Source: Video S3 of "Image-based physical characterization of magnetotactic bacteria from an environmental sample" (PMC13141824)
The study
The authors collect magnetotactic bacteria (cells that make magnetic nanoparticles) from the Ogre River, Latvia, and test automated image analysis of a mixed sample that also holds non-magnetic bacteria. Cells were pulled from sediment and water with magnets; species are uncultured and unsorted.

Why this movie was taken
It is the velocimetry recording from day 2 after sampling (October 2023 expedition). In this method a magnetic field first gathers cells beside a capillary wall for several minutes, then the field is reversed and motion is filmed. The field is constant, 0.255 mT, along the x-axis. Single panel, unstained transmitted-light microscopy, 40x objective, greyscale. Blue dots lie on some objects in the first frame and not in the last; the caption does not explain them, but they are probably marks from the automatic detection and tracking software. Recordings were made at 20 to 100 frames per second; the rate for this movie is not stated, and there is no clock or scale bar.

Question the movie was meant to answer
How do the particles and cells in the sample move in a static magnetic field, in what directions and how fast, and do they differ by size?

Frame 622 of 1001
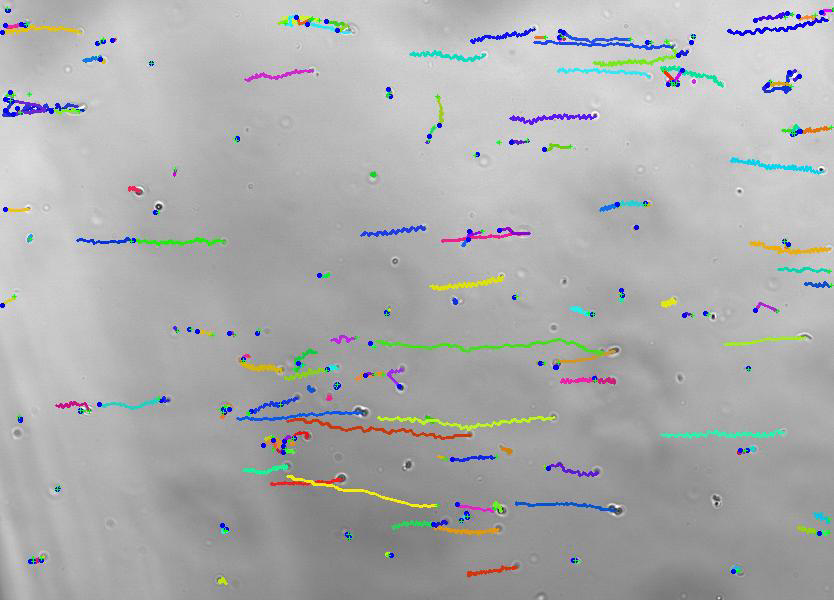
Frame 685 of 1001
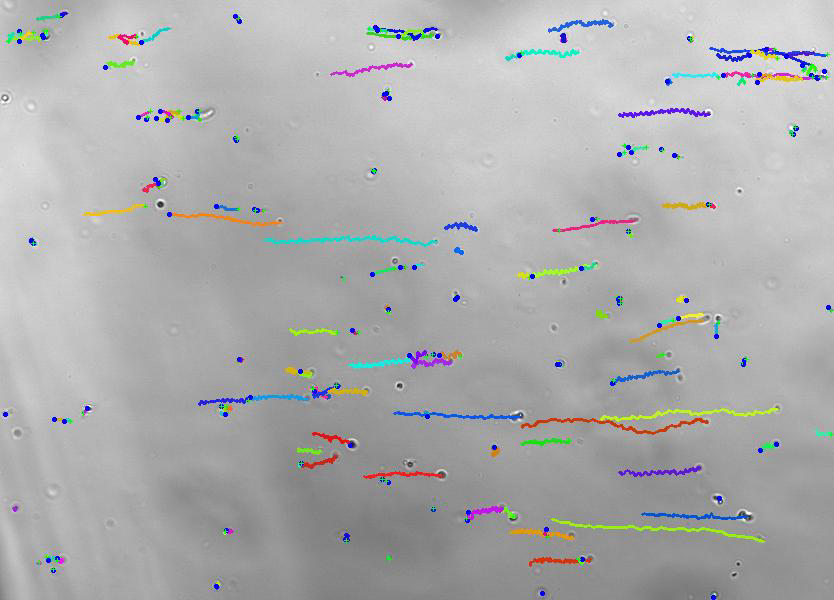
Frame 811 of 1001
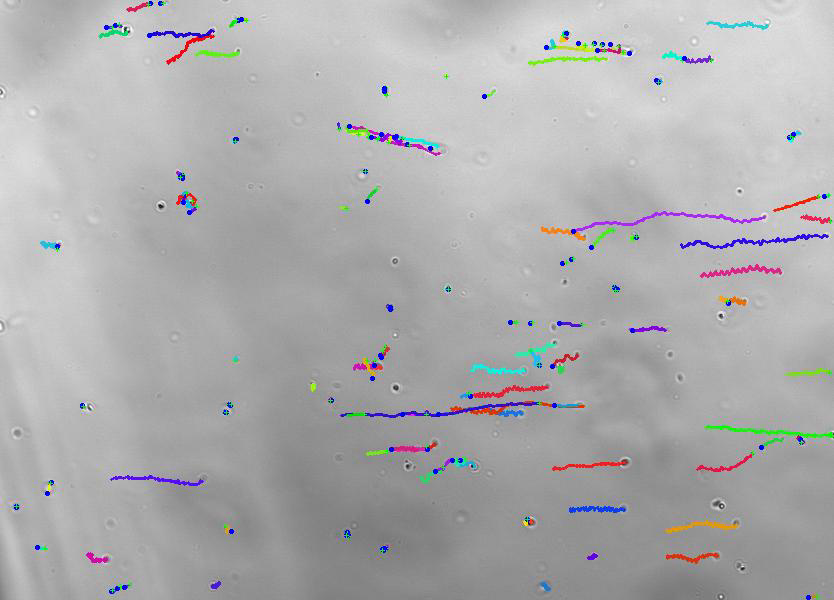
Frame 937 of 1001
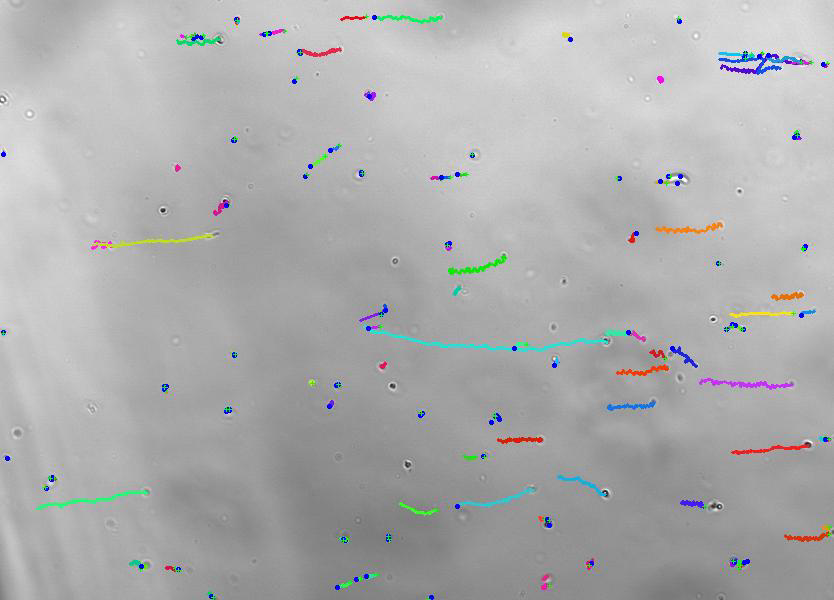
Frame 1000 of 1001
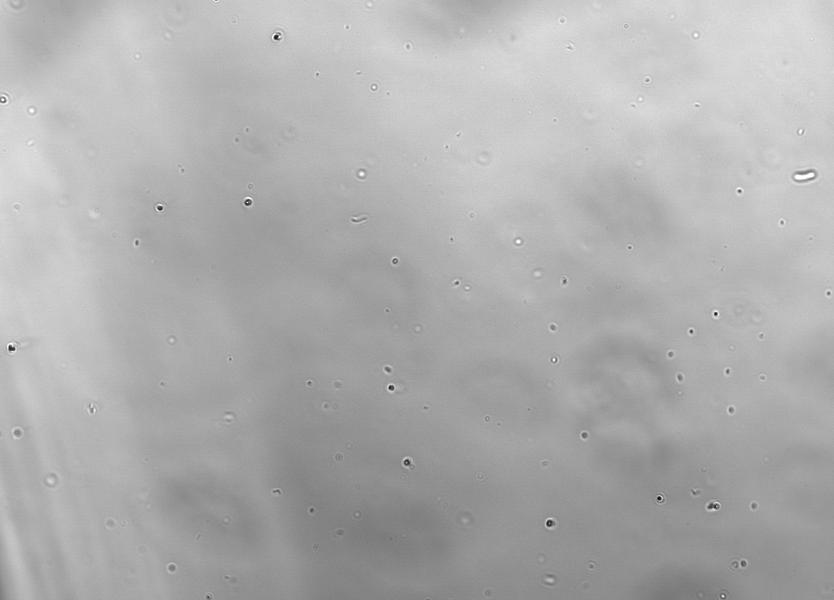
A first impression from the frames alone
Fast swimmers arrive very late, which simple speed sorting does not predict. Seen: one late arrival goes from about a tenth to about nine tenths of the field between frames 828 and 971, an even pace near 0.5-0.6% of field width per frame, as fast as or faster than most of the early wave. Two others cross at similar pace. Inference: if all cells left one gathering zone at reversal, speed times arrival time should be roughly constant. At this pace a cell swimming since frame 1 would have started several field widths beyond the edge, though the wall probably lies close by. These cells may have left late because they were stuck to the wall, swimming along it, held by an oxygen response or slow to switch swimming state. A hidden, bursting release would mean the population is not only sorted by speed.

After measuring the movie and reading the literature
A few fast magnetic bacteria arrive strangely late
After the magnetic field is flipped, most bacteria reach the view in order of speed, but about one in five of the fast ones tracked in from the edge came too late to have started with the rest and swum straight.

The decisive test, filming cells leaving the wall, cannot be done: the wall is off screen. What follows is inferred from cells entering the view.

When the field is reversed, bacteria held against a capillary wall can swim away. If all leave together, the quick arrive first, and each cell's speed times its arrival time should give about the same distance. I retracked the cells with the authors' overlay masked.

Most obey the rule. Fits place the start 200-370 pixels beyond the left edge, near the first frame. Of 56 fast tracks picked up at the edge, 42 give 133-672 pixels; 14 lie beyond a gap, at 940-4037. Removing a duplicate and a large rod leaves 11 of 53. I inspected ten of these and they are real bodies, one perhaps a clump. The reader's main example enters near frame 813 and crosses in about 170 frames; from frame 1 it would have begun nearly five fields away. Mirrored and time-reversed tracking gave no matching wrong-way swimmers.

Some results cut against a tidy picture. With tracks first caught in mid-field included, distances form a continuous tail rather than a separate group. Nine of the 21 cells in that longer list have extrapolated arrivals. Some cells change speed within the view. Every apparent pause-and-restart I found looked like a linking error.

The first reader's inference is partly right. A common start with straight swimming does not explain these cells. A bursting release is not supported: arrivals fit an even trickle, though the test is weak, and they share no lane. Late cells match early fast ones in contrast. One late cell turned nearly across the field before swinging along it, which fits leaving a wall or simply wandering.

The likeliest cause is mundane: cells trapped or stuck at the wall for different times. Cells from farther away, or travelling along the wall or at another depth, are not excluded. The day-1 movie also shows at least three fast swimmers very late, but its wall distance is unknown and my counts there are unreliable.

The paper pools speeds and plots no arrival times. Wall trapping of magnetic swimmers is known, as are individual waiting times and wall-guided motion. What remains is modest: in one movie, arrival order is not purely speed order.

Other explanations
1. Cells from farther away or outside the gathering zone. For: wall not visible; gathering need not be complete; counting mid-field tracks, distances form a continuous tail. Against: the main wave starts only 200-370 px out, and one second distance fails because 1.1 to 5.2 field widths are required. About 20%, and not excluded.
2. Cells swam along the wall or at another depth first. For: the curved entrant (1 cell). Against: the field should turn cells off such a path. About 15%.
3. Oxygen response or reversal of swimming direction. No oxygen data; no late fast leftward track in view, but off-screen reversals are invisible. About 10%.
4. Non-magnetic swimmers arriving at random. Against: 28 late fast rightward, 0 leftward tracks. About 3%.
5. Tracking or label artefact. Against: 10 of 11 inspected, controls clean. Single tracks were wrong (rod, duplicates), the group is not. About 2%.
6. Bursting or collective release. Not supported: 21 arrivals fit an even rate over frames 340-950 (KS p=0.79; Fano 0.68, p=0.71), and no shared lane (p=0.75-0.87). Weak test: window chosen after looking, n small, 9 of 21 arrival times extrapolated.

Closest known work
Nearest: PMC12440351 (opened, passages). Multicellular magnetotactic consortia are trapped against pore boundaries for prolonged periods at very high field and leave walls at scattered angles. Same: wall contact delays field-directed swimmers. Differs: multicellular, pore network, field pushes cells into the wall.
PMC11480751 (opened, passages): multicellular magnetotactic prokaryotes gathered at an air-water interface wait variable times, jump away and return. Same: one-by-one departures. Differs: active excursions with no field reversal.
PMC9365388 (opened, passages): single MSR-1 cells in chambers, wall torque competing with magnetic torque; no mass release.
PMC12442700 (opened, passages): E. coli surface residence time varies with each cell's tumble bias; non-magnetic.
Left as new: only that, in a mixed river sample after field reversal, about a fifth of fast edge entrants in one movie miss the common-start curve. Searches showed no paper measuring this; they cover open papers' titles and abstracts only.

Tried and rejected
1. First detection script gave no output; replaced.
2. First S2 tracking assumed rightward motion, 2 entrants; S2 cells swim left. Corrected runs gave 63-244 depending on the speed guess, so S2 counts are not used.
3. Shared lane near y 400: not significant (p=0.75-0.87).
4. Stop-then-go in view: k625 and k1451 look like linking errors; k1318 is a stationary object linked to a passing rod.
5. Brighter late cells: no difference (p=0.78).
6. Burst timing: not supported.
7. Early-versus-late split by arrival frame is partly circular; replaced by the count without an arrival cut.

